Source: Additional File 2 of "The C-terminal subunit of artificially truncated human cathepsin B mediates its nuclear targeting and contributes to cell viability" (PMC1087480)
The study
The authors express fluorescently tagged, shortened forms of the peptidase cathepsin B (CB) in cultured cells, and test where they localise, how they move and whether they affect the cells.

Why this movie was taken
It follows the single-chain form of CB, which lacks the signal peptide and propeptide, carrying a different fluorescent protein at each end (ECFP at the N-terminus, EYFP at the C-terminus; about 84 kDa). Two tags allow the two ends of the protein to be compared. LCLC-103H human large cell lung carcinoma cells express it transiently; not every cell does. The file opens with a title card, where "MM" means the same as "SC" (single chain). The caption lists both fluorescence channels, phase contrast and a superimposition of the last fluorescence frames; the exact arrangement and overlay colours are not stated. Widefield microscopy, 10× phase objective, one image every 3 min, 250 min in total. No scale is given.

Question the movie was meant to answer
Where is each tag in the cells over time, do the two channels differ, and how do expressing and non-expressing cells look and behave?

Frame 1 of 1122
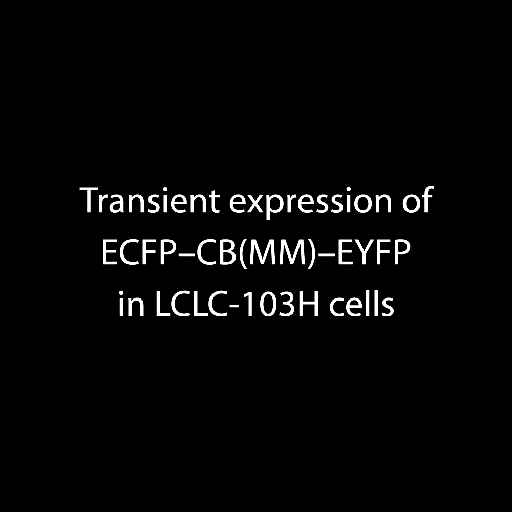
Human cathepsin B is normally made as a preproenzyme: its signal peptide feeds the nascent chain into the ER, the propeptide helps it fold and keeps it inactive, and mannose-6-phosphate sorting carries it to lysosomes, where the propeptide is removed. The single-chain form studied here lacks both leader segments, so LCLC-103H carcinoma cells should translate it on free ribosomes and leave it in the cytosol. There, without its folding aid, it may misfold and aggregate, or reach other compartments.

The two tags test whether the protein stays whole. ECFP and EYFP should coincide if the chain is intact, whereas a cut between them could let the ends separate. At about 84 kDa the whole fusion should cross nuclear pores poorly by passive diffusion, while a released tag of about 27 kDa would enter freely, so nuclear signal in one channel only would suggest cleavage. Neither tag reports whether the peptidase is folded or active. Because transfection is transient, non-expressing neighbours serve as internal controls for shape, movement and survival.

This frame holds only the title card naming ECFP–CB(MM)–EYFP in LCLC-103H cells. No cell is visible yet, so localisation and cell health at the start remain unknown.

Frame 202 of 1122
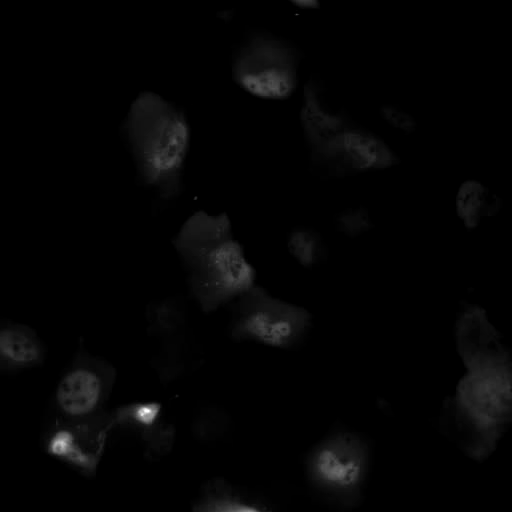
The N-terminal ECFP end reaches the nucleus in many expressing LCLC-103H cells. Their nuclei are brighter than the surrounding cytoplasm, with dark patches that are probably nucleoli excluding the protein. The faint, diffuse cytoplasmic signal fits synthesis in the cytosol without a signal peptide, and no dense lysosome-like cluster dominates.

How an 84 kDa chain would get in is open: ECFP may have been cut off and diffused in, or the whole fusion may be imported or retained by nuclear binding. Free ECFP alone would usually spread more evenly, although the greater thickness around the nucleus exaggerates the contrast in widefield. The EYFP channel will help decide.

One cell also carries small cytoplasmic puncta, perhaps aggregates or vesicles. Expression varies widely, as expected for transient transfection. Two compact, very bright cells may be highly loaded, thicker through rounding, or stressed; this first view of cells cannot show whether they are dying.

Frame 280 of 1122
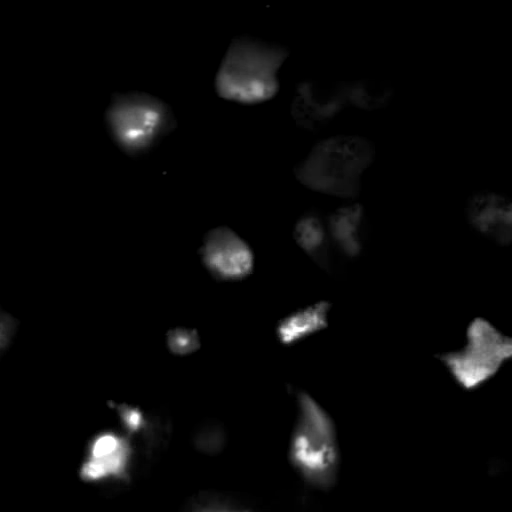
Expressing LCLC-103H cells lose their spread shape and shrink, which looks like the onset of cell death. It starts in one of the faintest: about 15 min into the record, a thin flat cell contracts and rounds within roughly 7 min, then keeps a small body with a bright core. More than an hour later several brighter cells go almost together. The cell with the clearest bright nucleus collapses first, then the large sheet-like cell retracts just as quickly into a compact form with pointed remnants, while others contract and their internal pattern coarsens or blurs. Failing adhesion with actomyosin contraction would do this. Packing the same protein into thicker cells explains part of the brightening, but the sheet-like cell's summed signal also rises. Other weakly expressing cells stay dim and spread, arguing against a general exposure change.

This could reflect toxicity of the truncated CB, by proteolysis or misfolding, but a faint cell dying first does not suggest a simple dose effect, and light damage sensitised by the fluorophores remains possible. Non-expressing cells are not visible here; phase contrast must show whether they survive.

One of the two compact cells noted earlier re-spread and dimmed before the late contraction, so its initial rounding was not terminal.

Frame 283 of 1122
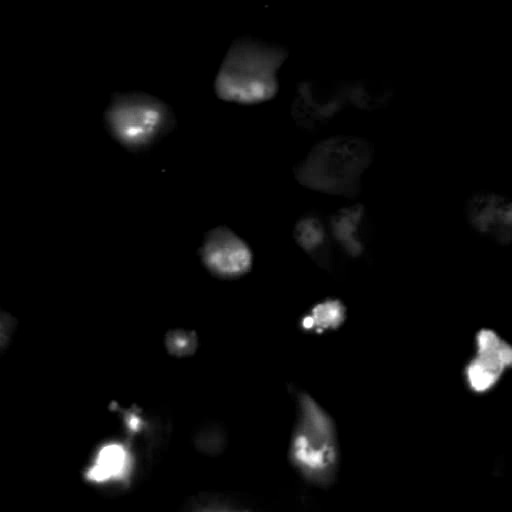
The dying cells move from contraction to blebbing, which favours an apoptosis-like death over simple detachment. The narrow, coarsely textured cell rounds up and puts out one very bright sphere and at least one smaller bud, while the large retracted cell loses its pointed attachments and becomes a lobed, brighter body. In apoptosis elsewhere, caspase-activated ROCK1 drives actomyosin contraction, and cytoplasmic pressure pushes membrane blebs out where the cortex gives way. Both cells keep their ECFP, so their plasma membranes have probably not ruptured.

The sphere outshines the thicker cell body, so it is probably not just dilute cytosol; it may hold concentrated or aggregated fusion protein, or a nuclear fragment carrying ECFP. The small cell beside the brightest one also shows rounded buds.

The tear-shaped cell and other fairly bright neighbours hardly change, so death is asynchronous and current ECFP brightness alone does not set its timing. Caspase activity and the cause of death remain untested here.

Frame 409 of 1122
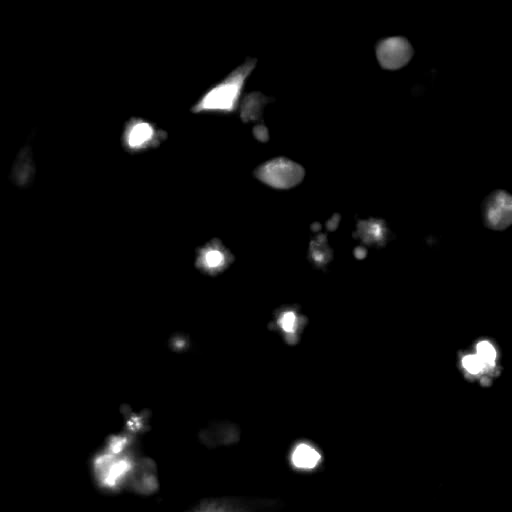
Death now spreads through most of the expressing LCLC-103H cells in view, each contracting and then blebbing on its own schedule. The dim pair goes within about 10 min, before several brighter cells. The central cell collapses abruptly later, and then the upper-left and tear-shaped cells round almost together, so the tear-shaped cell's earlier stability was only delay. The cell at the top tightens into a wedge and its faint neighbour blebs, while the flat cell below them shrinks slowly into a spindle.

A second dim death ahead of brighter cells further weakens a simple dose explanation. Small amounts of truncated CB may suffice, or illumination may add damage; phase contrast of non-expressing cells is needed to tell.

The bright sphere on the coarsely textured cell does not last: within about 7 min it merges back into, or comes to lie over, the body, as a retracting bleb would, so it was not then a shed fragment. The central cell keeps a bright core inside a dimmer ring of blebs, probably a thick or condensed, perhaps nuclear, centre with thin cytosolic protrusions. Blebs from the dim pair appear separate, as apoptotic bodies would. The first collapsed cell fades, perhaps through leakage or bleaching.

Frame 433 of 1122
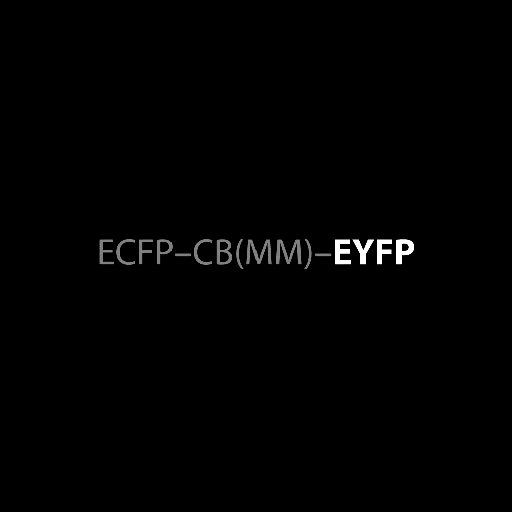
This card turns from the N-terminal to the C-terminal end of the same protein, by highlighting EYFP in the ECFP–CB(MM)–EYFP name. No cell is visible, so the signal has not been lost biologically, and the ECFP series leaves most expressing cells contracted or blebbing.

EYFP now tests how ECFP came to be in the nuclei. If the chain stays whole, both ends should share the nuclei, puncta and bright cores of dying cells. If it is cut between the tags, the two patterns could separate, although fragments that both diffuse freely could still overlap, so a match would not prove integrity.

One difference would need care: EYFP is quenched by acid far more readily than ECFP, so puncta bright only in ECFP could be acidic lysosomes, or cytosol acidifying during death, rather than cleavage. Whether non-expressing neighbours survive still awaits phase contrast.

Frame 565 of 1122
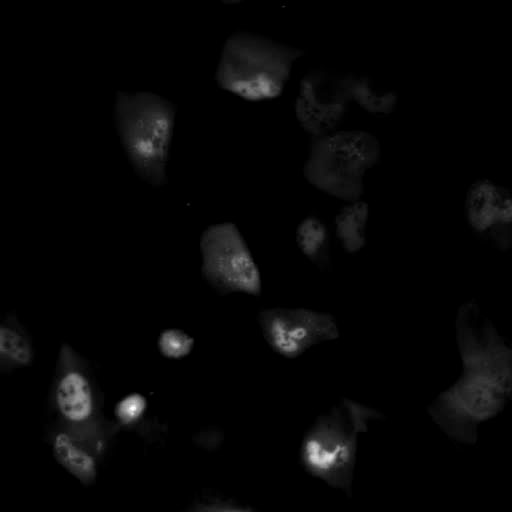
The C-terminal EYFP end also concentrates in LCLC-103H nuclei and spares nucleolus-like patches, so both ends of the fusion reach the nucleus. This argues against a freed ECFP tag entering alone. It fits nuclear import or retention of the whole chain, although two separately entering fragments would look the same. Some cytoplasmic puncta carry EYFP too; since acid quenches EYFP, aggregates or weakly acidic vesicles are likelier than strongly acidic lysosomes.

The EYFP series appears to replay the same cells from early on. The faint, narrow cell abruptly rounds up, then gains a bright core, matching the first collapse seen with ECFP. Nuclear excess is not fixed: one dim, spread cell above the pair starts with a bright nucleus, but its cytoplasm becomes as bright within about an hour, and ECFP did the same. Nuclear exit, or new protein accumulating outside, would both fit.

Others remain spread or flatten further: the bright, rounded cell extends a thin lamella-like protrusion, so strong expression does not yet prevent spreading. Many cells brighten without rounding, probably through continued synthesis and EYFP maturation. One persistent bright ring beside a lobed nucleus is probably a nuclear lobe or micronucleus around a nucleolus.

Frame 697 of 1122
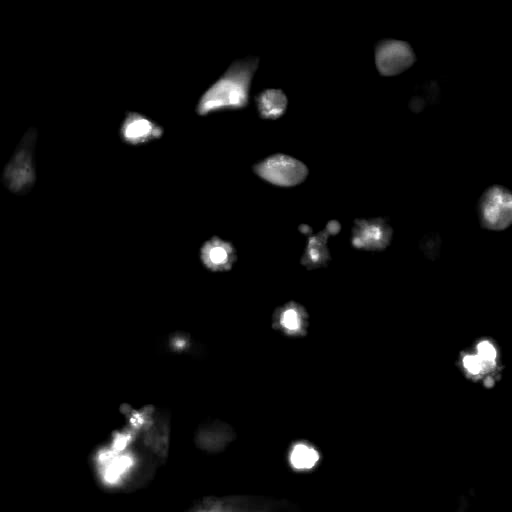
The C-terminal EYFP end stays with the LCLC-103H cells as they die, repeating the ECFP sequence in the same cells: contraction, then blebbing. EYFP fills the bright cores and more weakly the surrounding blebs, as ECFP did, so death brings no obvious separation of the two ends; matching cleaved fragments remain possible. Bright EYFP also argues against strong acidification in these cores, though display saturation hides detail.

Collapse is quick but staggered. The lower-left pair rounds first, then the large flat cell and the cell with the lobed nucleus, whose pattern coarsens just beforehand. The dim pair breaks into blebs minutes later, ahead of the brighter central cell. The upper-left cell and the strongly loaded cell at lower right keep spread cytoplasm longest and then round together, so EYFP level alone does not time death either.

The first collapsed cell puts out faint, ballooning protrusions and loses its dim periphery but keeps a bright core. Probably soluble protein leaks out, as in secondary necrosis, while condensed or aggregated protein stays; bleaching alone would not spare the core so selectively.

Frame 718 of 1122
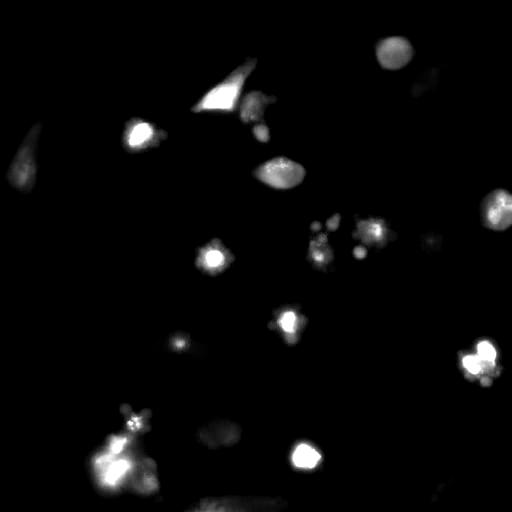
Dying LCLC-103H cells now pack EYFP-tagged material into large buds. The small rounded cell beside the wedge-shaped one gathers its signal to one side, then abruptly extrudes a bright sphere while its body dims. So the C-terminal end moves into the bud rather than simply brightening there. The bud probably carries aggregated protein or nuclear material, though some protein may also leak from the body. The right-hand member of the dim pair likewise sheds a bright sphere. These look detached, like apoptotic bodies, but thin bridges could be invisible.

Blebs keep changing shape and position on the dim pair and on the two central cells, suggesting that their actomyosin cortex still works and ATP remains. The first collapsed cell barely moves, fitting a later, spent stage.

Death also reaches the dim flat cell against the lower-left cluster, which abruptly contracts into lobes. The wedge-shaped cell narrows more slowly between pointed ends, probably pulling against its remaining adhesions, while the lens-shaped cell with puncta stays intact.

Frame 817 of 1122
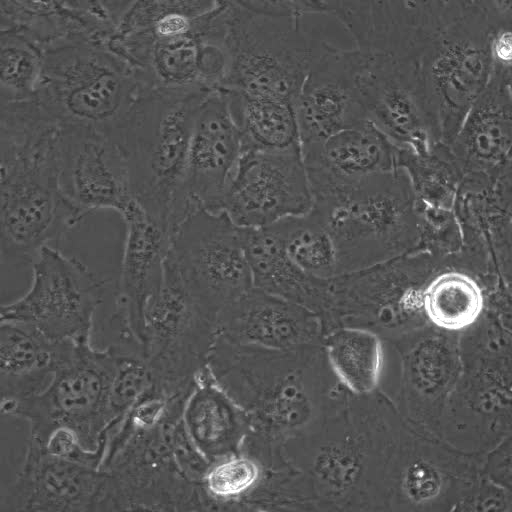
Most LCLC-103H cells in the phase view are spread and look healthy, forming a nearly confluent sheet with thin lamellae and overlapping edges. Roughly fifty are visible against about twenty with early fluorescence, so more than half are internal controls without detectable label. Because phase contrast restarts the same record, their spread shape shows good starting condition, not yet survival. If they stay flat under the same illumination while expressers collapse, general light damage becomes unlikely, although fluorophore-sensitised damage would remain possible.

Several dark, dense nucleoli stand out in many nuclei. In labelled cells they lie where the early fluorescence showed dark patches, supporting the reading that nucleoli exclude the tagged protein.

A few cells are already round and refractile. The largest, smooth and ringed by a halo, had no label of its own at the matching time and may be mitotic or newly detached; this view alone cannot tell. The granular body beside it is probably debris from an earlier death. The fluorescence series ended with no further clear change among the blebbed cells.

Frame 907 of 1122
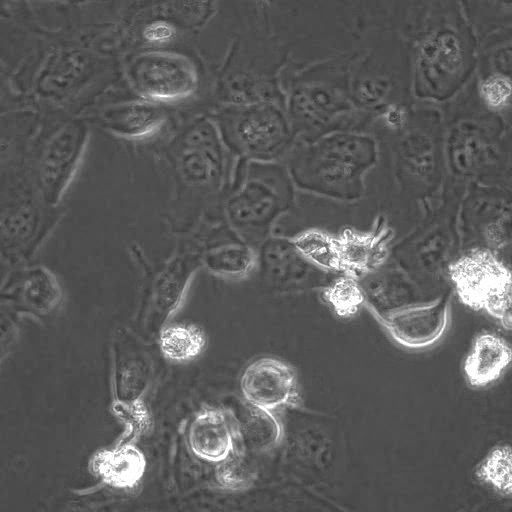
The LCLC-103H sheet is losing both cells and cohesion, as some cells die and others pull in their edges, leaving a wide bare gap. Collapse is staggered, with one lower-left cell rounding and blebbing about 15 min into the record and several others following abruptly from about 90 min, including a mid-sheet group. They become refractile and granular with knobbly blebs, and most coincide in place and time with collapses seen in fluorescence.

The large round cell stayed smooth for most of the interval, then turned into a lobed, granular mass at about 100 min without visibly dividing, so death is now likelier than normal mitosis. It shows neither tag at the matching time, so a cell without detectable label dies alongside the expressers. Its flat neighbour first becomes a taut triangle, then a sling-like crescent held at two ends, probably because tension persists as its lower attachments fail.

Many upper cells remain spread, with intact-looking nucleoli, so death is far from universal. However, some cells that have not blebbed are narrowing too. Because the round cell was already detached at the start, it may have been failing before imaging; light damage or expression below detection also remain possible.

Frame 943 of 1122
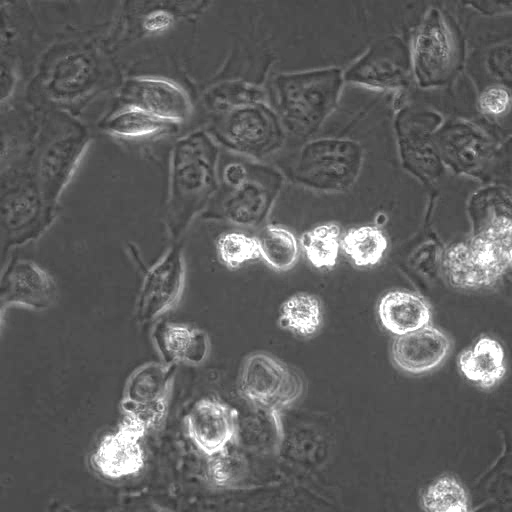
Death spreads along the edge of the LCLC-103H gap, and the sheet above is losing cohesion too. An oval cell at the margin abruptly becomes a blebbing ball, matching the collapse of the central expresser; its flat neighbour then narrows and rounds smoothly, and the mid-sheet group resolves into two separate blebbing bodies. The sling-like cell rounds slowly while still tethered. The adjoining flat cell then detaches suddenly, leaving two smooth round cells side by side, which fits contractile tension outlasting failing attachments.

Some earlier dead cells probably enter secondary necrosis. The large granular mass loosens and loses refractility, and a blebbed lower-left cell dims as clear, angular membrane pouches form around its granular core, as expected if water enters through a failing membrane; focus drift could add to the dimming.

Upper cells pull into straight-edged polygons joined by thin bridges, and one tightens into a spindle, yet most keep distinct nucleoli. The two smooth round cells showed no label in the fluorescence series, so retraction and detachment clearly reach cells without detectable CB. Losing neighbours, released factors or light stress could do this.

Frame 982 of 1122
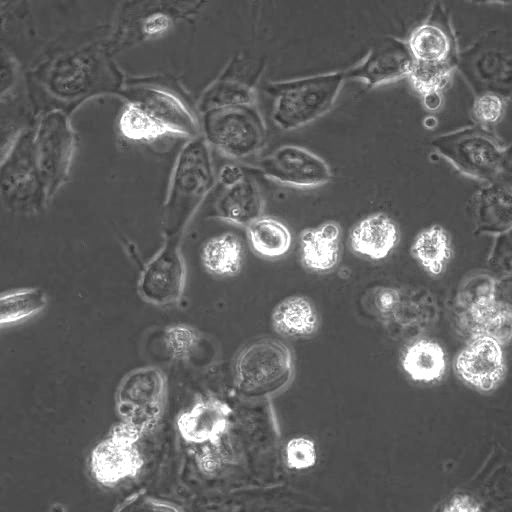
LCLC-103H cells now die in two visibly different ways. One of the two smooth round cells becomes briefly knobbly, then balloons within minutes, loses its refractility and leaves a pale granular ghost with a bright remnant, without the prolonged blebbing seen elsewhere. Such sudden loss of contrast fits membrane rupture and leakage of cytosol, a necrosis-like death. Its partner instead keeps shrinking and turns densely refractile, with a knobbly surface only at the end. Neither has detectable label.

The contraction-and-bleb route also recruits more cells: the lens-shaped cell in the upper pair and a flat cell low in the gap, both bright expressers in fluorescence, the faintly labelled small triangular cell and, later, a faintly labelled one beneath the spindle. The spindle itself rounds smoothly, leaving retraction fibres; early death or mitotic rounding remain possible. At the very end the ringed cell low in the gap begins to contract into bright lobes.

The earlier pouches become clear, round balloons and the large granular mass also blisters, strengthening secondary necrosis over focus drift. Most remaining upper cells keep visible nucleoli but narrow further. With unlabelled cells dying too, death is not confined to detectable expressers.

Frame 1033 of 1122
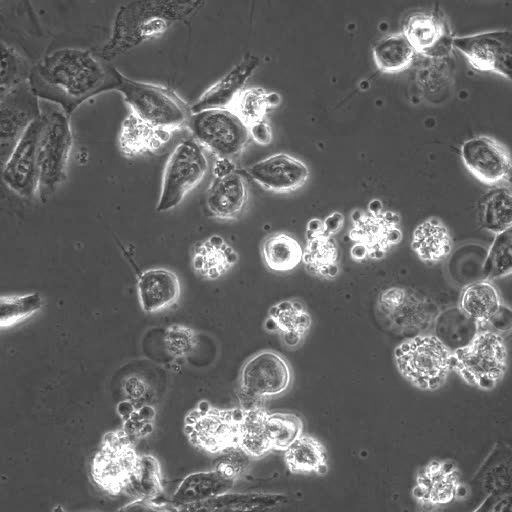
Death is now moving into its leaky late stage in cells that collapsed earlier, while retraction and blebbing recruit more of the LCLC-103H sheet. The pale cell at lower left abruptly swells into a clear sphere around a shrunken granular remnant, and the blebbing mass at upper right fades to a ghost. Balloons also enlarge on the right-hand group. Water is probably entering through failing membranes. Across the gap, many small blebs become larger, clear spheres, suggesting swelling and weakened cortical control, though membranes need not yet have ruptured.

Low in the gap, the contracting ringed cell and its flat neighbour collapse into one blebbing clump within minutes; later a long flat cell beside the lower-left cluster snaps back. In the upper sheet, a bridge snaps, one cell retracts, rounds and then blebs, and its former partner rounds smoothly, showing that tension persists as adhesion fails. Both bridged cells were labelled; the swelling lower-left cell was not.

Several upper-left cells remain attached with visible nucleoli, but they too have narrowed. Retraction is thus wider than blebbing and includes cells without detectable label. The final frames are a held image, so their stillness does not mean death has stopped.

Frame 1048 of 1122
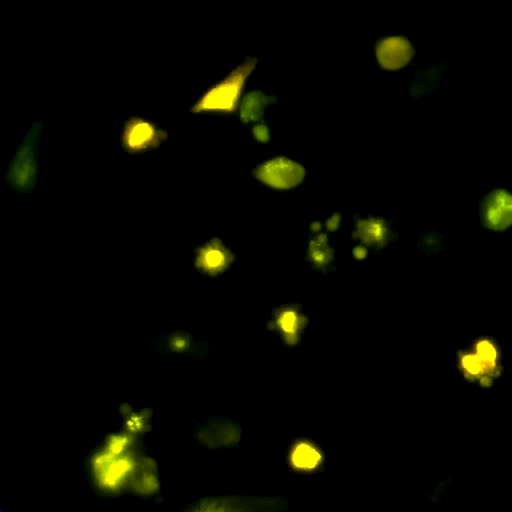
By the end, death in the LCLC-103H sheet is associated with the truncated CB but clearly not confined to detectable expressers. The overlay matches the held phase image cell for cell, down to individual buds. Roughly fifteen of about twenty labelled cells are blebbed or ruptured, whereas most attached, though narrowed, upper cells carry no visible label. Yet at least five cells without label have also died: the left member of the large blebbed pair at lower right, the ghost and the ballooned mass above it, the clear swollen cell at lower left and part of the clump low in the gap. Leakage could explain missing label in the pale ones but is unlikely in the refractile blebbed cell. Expression below detection, damage from dying neighbours or light stress may contribute. The bright wedge-shaped and dimmer lens-shaped cells have not blebbed, so label level does not set the timing.

The balloons of the first collapsed cell are nearly empty while its core keeps label, supporting secondary necrosis.

Both tags still share cores and buds, with no clear separation. The channel balance varies between cells, mostly with dim cells showing relatively less ECFP, so channel scaling could explain much of it; EYFP maturation or bleaching could add, and cleavage remains untested.

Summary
Human cathepsin B without its signal peptide and propeptide should be made in the cytosol, without its normal route to lysosomes. In LCLC-103H cells both tagged ends were diffuse in the cytoplasm, concentrated in many nuclei and sparse in nucleoli, with puncta in some cells. ECFP, EYFP and phase contrast replay the same 250 min, at about 1.2 min per file frame, so events can be matched between them.

Early on, most cells were spread, about twenty of roughly fifty with label (frames 202, 565, 817). A faint expresser collapsed at about 15 min. From about 90 min others contracted abruptly, blebbed and shed buds, in staggered fashion (frames 280–409, 565–718). In phase contrast the sheet opened a gap (frames 907–943), and some dead cells then swelled and paled, probably through membrane failure (frames 982–1033). This sequence resembles apoptosis passing into secondary necrosis, with some more directly necrosis-like death. Caspases and membrane permeability were not measured.

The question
The movie answers partly. Both tags occupy nuclei, cytoplasm and some puncta, then the cores and buds of dying cells (frames 202, 409, 565, 697, 1048). Their patterns match closely within nearly all cells (pixel correlation mostly above 0.9), although their relative strength differs between cells; this cannot prove that the chain stays whole. In the paper's 40× movie of CB(SC)–EYFP, label is granular and overlies the nucleus around the nucleoli; such granules could blur into diffuse signal at 10×.

Roughly three quarters of labelled cells end blebbed or ruptured, whereas most cells without visible label stay attached, with bodies narrowed (frame 1048). The association is imperfect: at least five unlabelled cells die, one at about 100 min alongside the main wave of expressers, and some labelled cells have not blebbed. Dim expression may lie below the display threshold. Without cells expressing the tags alone or inactive CB, toxicity of truncated CB cannot be separated from light damage, with or without fluorophore sensitisation.

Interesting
1. Expression level does not set death timing. The faintest cell collapses first, the dim pair blebs before several brighter cells, and the bright wedge-shaped cell has still not blebbed (frames 280, 409, 1048). Cell state or time since expression began may matter. Confidence is high for the observation, low for the cause. Test: track brightness from onset with a caspase reporter, using catalytically inactive CB and varied illumination.

2. Dying cells keep dense labelled cores while their balloons look nearly empty (frames 697, 1048). Aggregates or nuclear binding may hold the protein as soluble protein leaks. Confidence is moderate. Test: combine a DNA stain, a membrane-impermeant dye, photobleaching recovery and an aggregate stain.

3. Channel balance differs between cells. Much of this follows brightness, as channel scaling would produce, but two similarly bright, largely unsaturated, unblebbed cells still differ: the round cell near the top and the one at the right edge (frame 1048). The right-edge cell has relatively low ECFP from the start, so dying did not cause it. Unequal fragment loss after cleavage, EYFP maturation, pH or bleaching could. Confidence is moderate for the difference, low for cleavage. Test: acceptor-photobleaching FRET, immunoblots for both tags, and a fixed-ratio tandem control.

